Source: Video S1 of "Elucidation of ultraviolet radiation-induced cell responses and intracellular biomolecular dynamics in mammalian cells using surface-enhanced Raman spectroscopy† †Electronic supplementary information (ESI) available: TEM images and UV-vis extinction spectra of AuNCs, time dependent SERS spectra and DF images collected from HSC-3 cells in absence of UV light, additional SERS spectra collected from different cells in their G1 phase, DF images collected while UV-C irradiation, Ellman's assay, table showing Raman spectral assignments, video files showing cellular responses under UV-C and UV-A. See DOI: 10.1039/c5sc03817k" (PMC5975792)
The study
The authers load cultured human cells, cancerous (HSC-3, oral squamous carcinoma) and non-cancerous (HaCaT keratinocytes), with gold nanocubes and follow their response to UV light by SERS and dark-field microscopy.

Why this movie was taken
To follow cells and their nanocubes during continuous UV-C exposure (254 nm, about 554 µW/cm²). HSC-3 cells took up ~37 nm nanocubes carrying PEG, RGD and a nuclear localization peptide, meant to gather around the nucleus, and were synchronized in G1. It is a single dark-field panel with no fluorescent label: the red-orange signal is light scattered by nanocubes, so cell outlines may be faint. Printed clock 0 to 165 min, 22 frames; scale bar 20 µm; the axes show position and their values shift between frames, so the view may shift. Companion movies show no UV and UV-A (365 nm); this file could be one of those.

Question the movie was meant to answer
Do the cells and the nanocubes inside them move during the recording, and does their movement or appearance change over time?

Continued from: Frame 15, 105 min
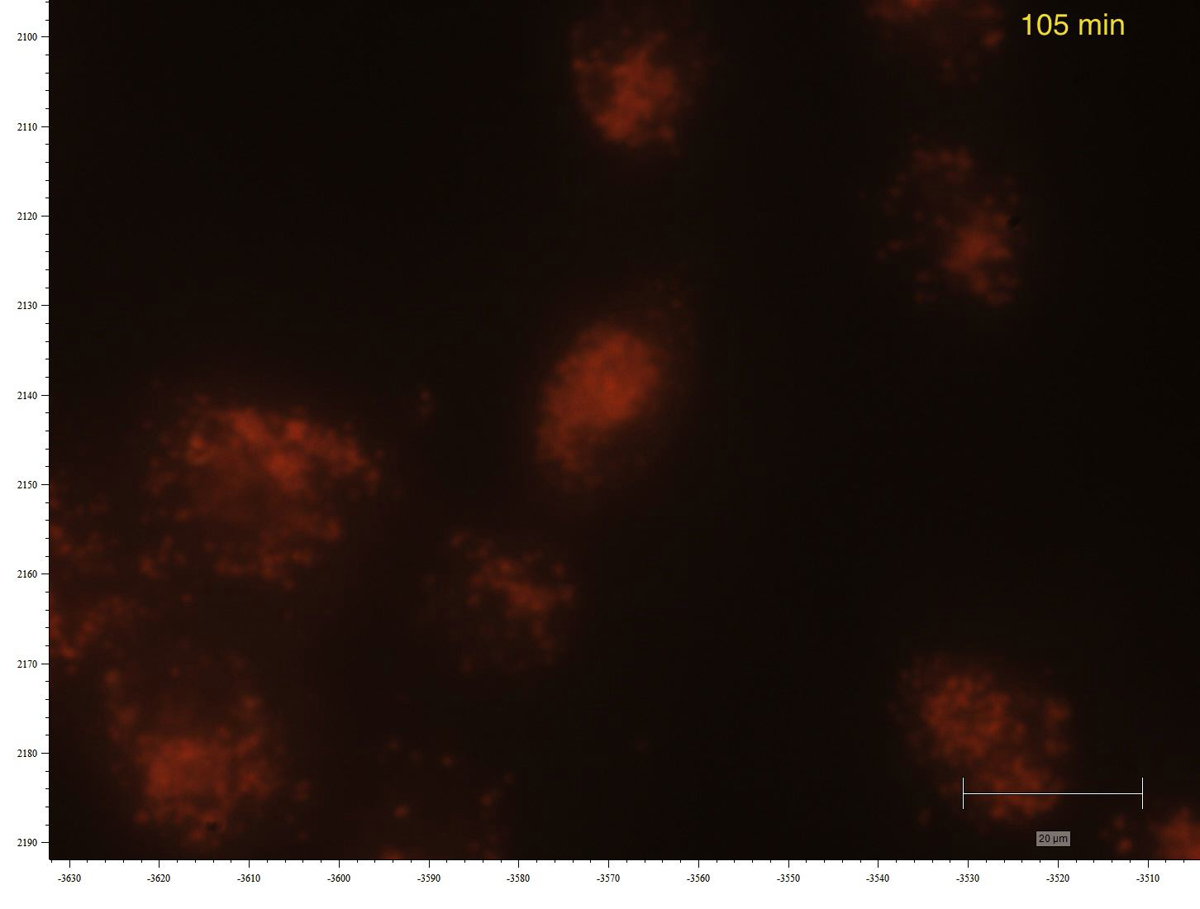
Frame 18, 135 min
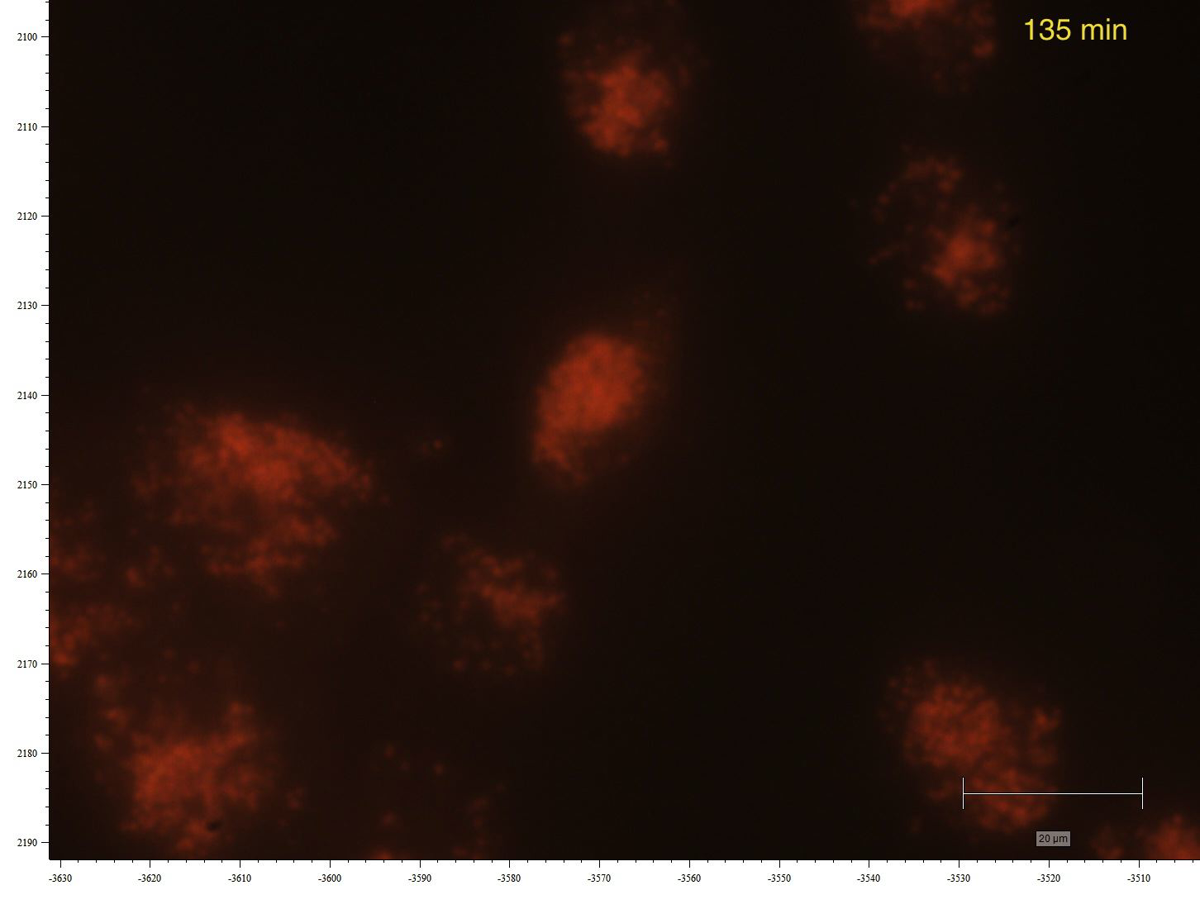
The HSC-3 cells remain arrested, now for about 85 min. They keep their spacing to within about 1 µm, apart from a shift shared by the whole field. The small cell's bar and the lower-right cell's knot and arm persist. Losing directed transport and crawling together for this long fits failed energy supply or an immobilized cytoskeleton. UV-C damage remains a possible but unconfirmed cause.

The left cell's sparse zone between band and arc looks partly filled, and the lower-left cell's mass appears broader. Slow passive drift of vesicles could do this, as could focus, so neither is good evidence of revived motor transport.

The scatterer beside the left cell moves again, about 4 µm toward the small cell, mostly between 115 and 125 min, while cargo inside the cells stays put. This supports passive, loosely tethered motion outside the stalled cytoplasm.

Cargo in all the main cells regains some brightness, making focus or exposure likelier than cargo loss for the earlier dimming. No cell visibly fragments or loses its cargo.

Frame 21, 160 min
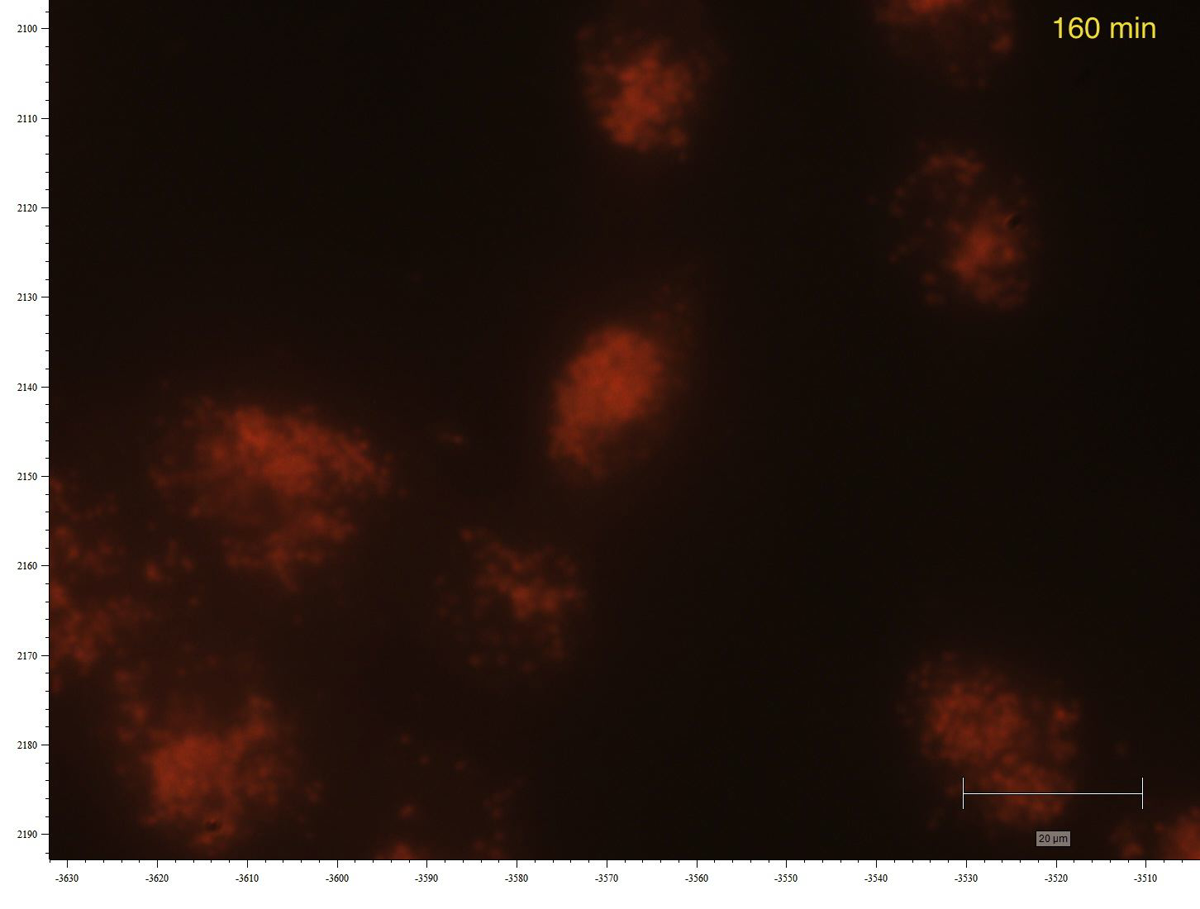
The HSC-3 cells are still arrested, now for about 110 min. Over these 25 min every cargo cloud shifts by the same 2 µm or so with the view, and once that is discounted none moves by more than a few tenths of a µm. Finer patterns persist too, including the vesicle arc in the upper-right cell and the small cell's bar.

This stillness says more than that the motors have stopped. Vesicles loose in a watery cytoplasm would spread many µm by diffusion in this time, so these are probably trapped in a crowded or stiffened cytoskeletal network. In HeLa cells, ATP depletion adds a solid-like elasticity to the cytoplasm (PMC10209042). Cells that died in place without spilling their contents could look the same, since membranes are unseen.

The filling of the left cell's gap and the broadening of the lower-left cell do not progress, so the slow drift I suggested at 135 min looks less likely than focus. The scatterer beside the left cell barely moves, with at most a slight pivot. UV-C remains an unconfirmed cause.

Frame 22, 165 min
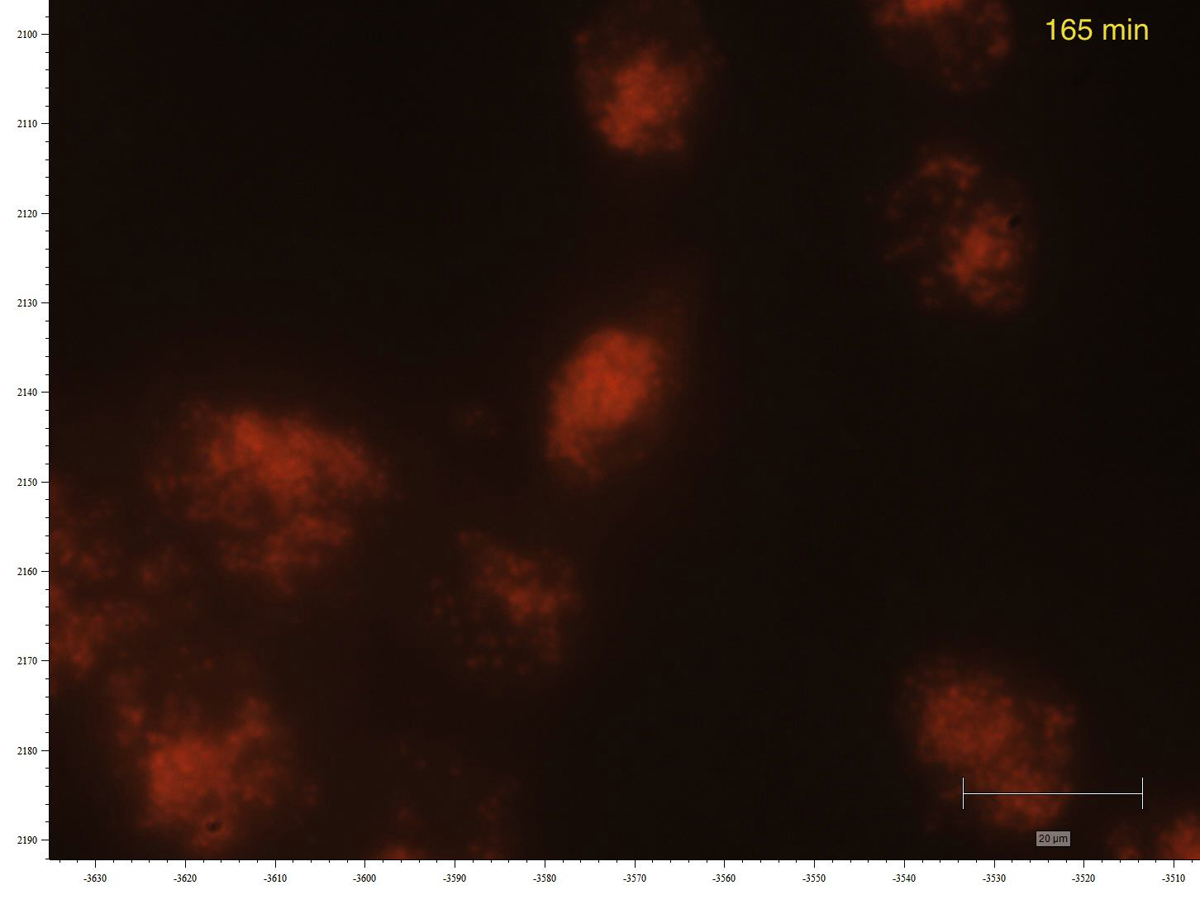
The HSC-3 cells end the recording still arrested, about 115 min after motion ceased. Over these 5 min the cargo clouds keep their spacing to within about 1 µm, and the left cell's band, the small cell's bar and the upper-right cell's arc persist. Outlying vesicles look blurrier in several cells at once, so focus is likelier than cargo loss.

The scatterer beside the left cell fades, spreads and moves about 3 µm away from that cell. It still behaves as a loose or tethered body outside the immobile cytoplasm.

The cells thus crawled and remade their cargo patterns until about 35 min, nearly stopped by 40 min and were still by 50 min, without visible fragmentation. If this is the UV-C file and the lamp was on from 0 min, the nominal dose was roughly 1.2 J/cm² at 35 min and 1.7 J/cm² at 50 min. That is several hundred times the 20 J/m² (2 mJ/cm²) that causes death of some cultured cells after a day or more (PMC3344218). Such a dose could plausibly cause oxidative damage and PARP-driven loss of NAD+ and ATP, as proposed for UV-exposed keratinocytes (PMC11171802), stopping motors sooner than blocked transcription would.

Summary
HSC-3 cells carry gold nanocubes, probably packed in endosomes and lysosomes, so the scattering traces cytoplasmic cargo. In other cells, dynein gathers such vesicles near the nucleus, kinesin spreads them, and actomyosin moves the whole cell; none of these motors is visible here. From 0 to 35 min the cells were active. The upper-right and central clouds drew closer by about 15 µm in 20 min, at up to about 1.3 µm/min, and vesicles were gathered and dispersed within 5–15 min: the upper-right cell formed a dense core by 20 min, and the lower-right cell went from ring to cluster to scatter. Between 20 and 35 min the lower-right cloud moved about 13 µm. By 40 min crawling had almost ended, and by 50 min the cargo patterns were fixed too. From then to 165 min, spacing and cargo patterns barely changed. No cell visibly fragmented or lost its cargo. Failed energy supply, a stiffened cytoplasm or death in place could explain this arrest.

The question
Yes: both cells and cargo move early, and both nearly stop later. The movie answers this clearly for cargo and partly for cells, whose edges are unseen. Comparing 0 with 20 min shows clouds remade and spacing altered; 20 to 35 min contains the lower-right cell's long move. Comparing 55, 135 and 165 min shows the same left-cell band, small-cell bar and lower-right knot and arm. After removing the shared view shift, the clouds hold their places to within about 1 µm over these 110 min, except that the central cell's mass drifts by about 2 µm. Scattering dims mainly in one step between 20 and 35 min and fine detail softens slowly later; lamp, camera or focus changes could cause this.

The study's two companion movies do not stall: their cells keep remaking cargo patterns to the last labelled times, 280 and 80 min. Dark-field imaging alone therefore does not usually freeze these cells, and this file fits the UV-C exposure best. The companions also lack treatment labels, so UV-C as the cause remains likely rather than shown.

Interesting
1. Crawling and cargo rearrangement fade in all visible cells within about 15 min, between 35 and 50 min. A shared loss of ATP or cytoskeletal function could link them. The timing is well supported, the cause is a guess. ATP and microtubule reporters, with PARP inhibition and matched no-UV and UV-A controls at the same lamp intensity and temperature, would test it.

2. Vesicles hold their places for about 115 min instead of dispersing, suggesting a crowded, solid-like cytoplasm, as ATP depletion produces in HeLa cells (PMC10209042), or cells dead but structurally preserved. I am confident in the persistence, moderately in trapping. Faster particle tracking or microrheology, with a membrane-integrity dye, would separate these.

3. A scatterer between the left and central cells appears at 50 min and keeps shifting by several µm after the cells stall, yet stays within about 10 µm. Free nanocubes would have diffused away, so it may be a cluster tethered to a thin process and moved passively, or loosely attached debris; confidence is low. Membrane labelling and gentle flow would show whether it is attached.

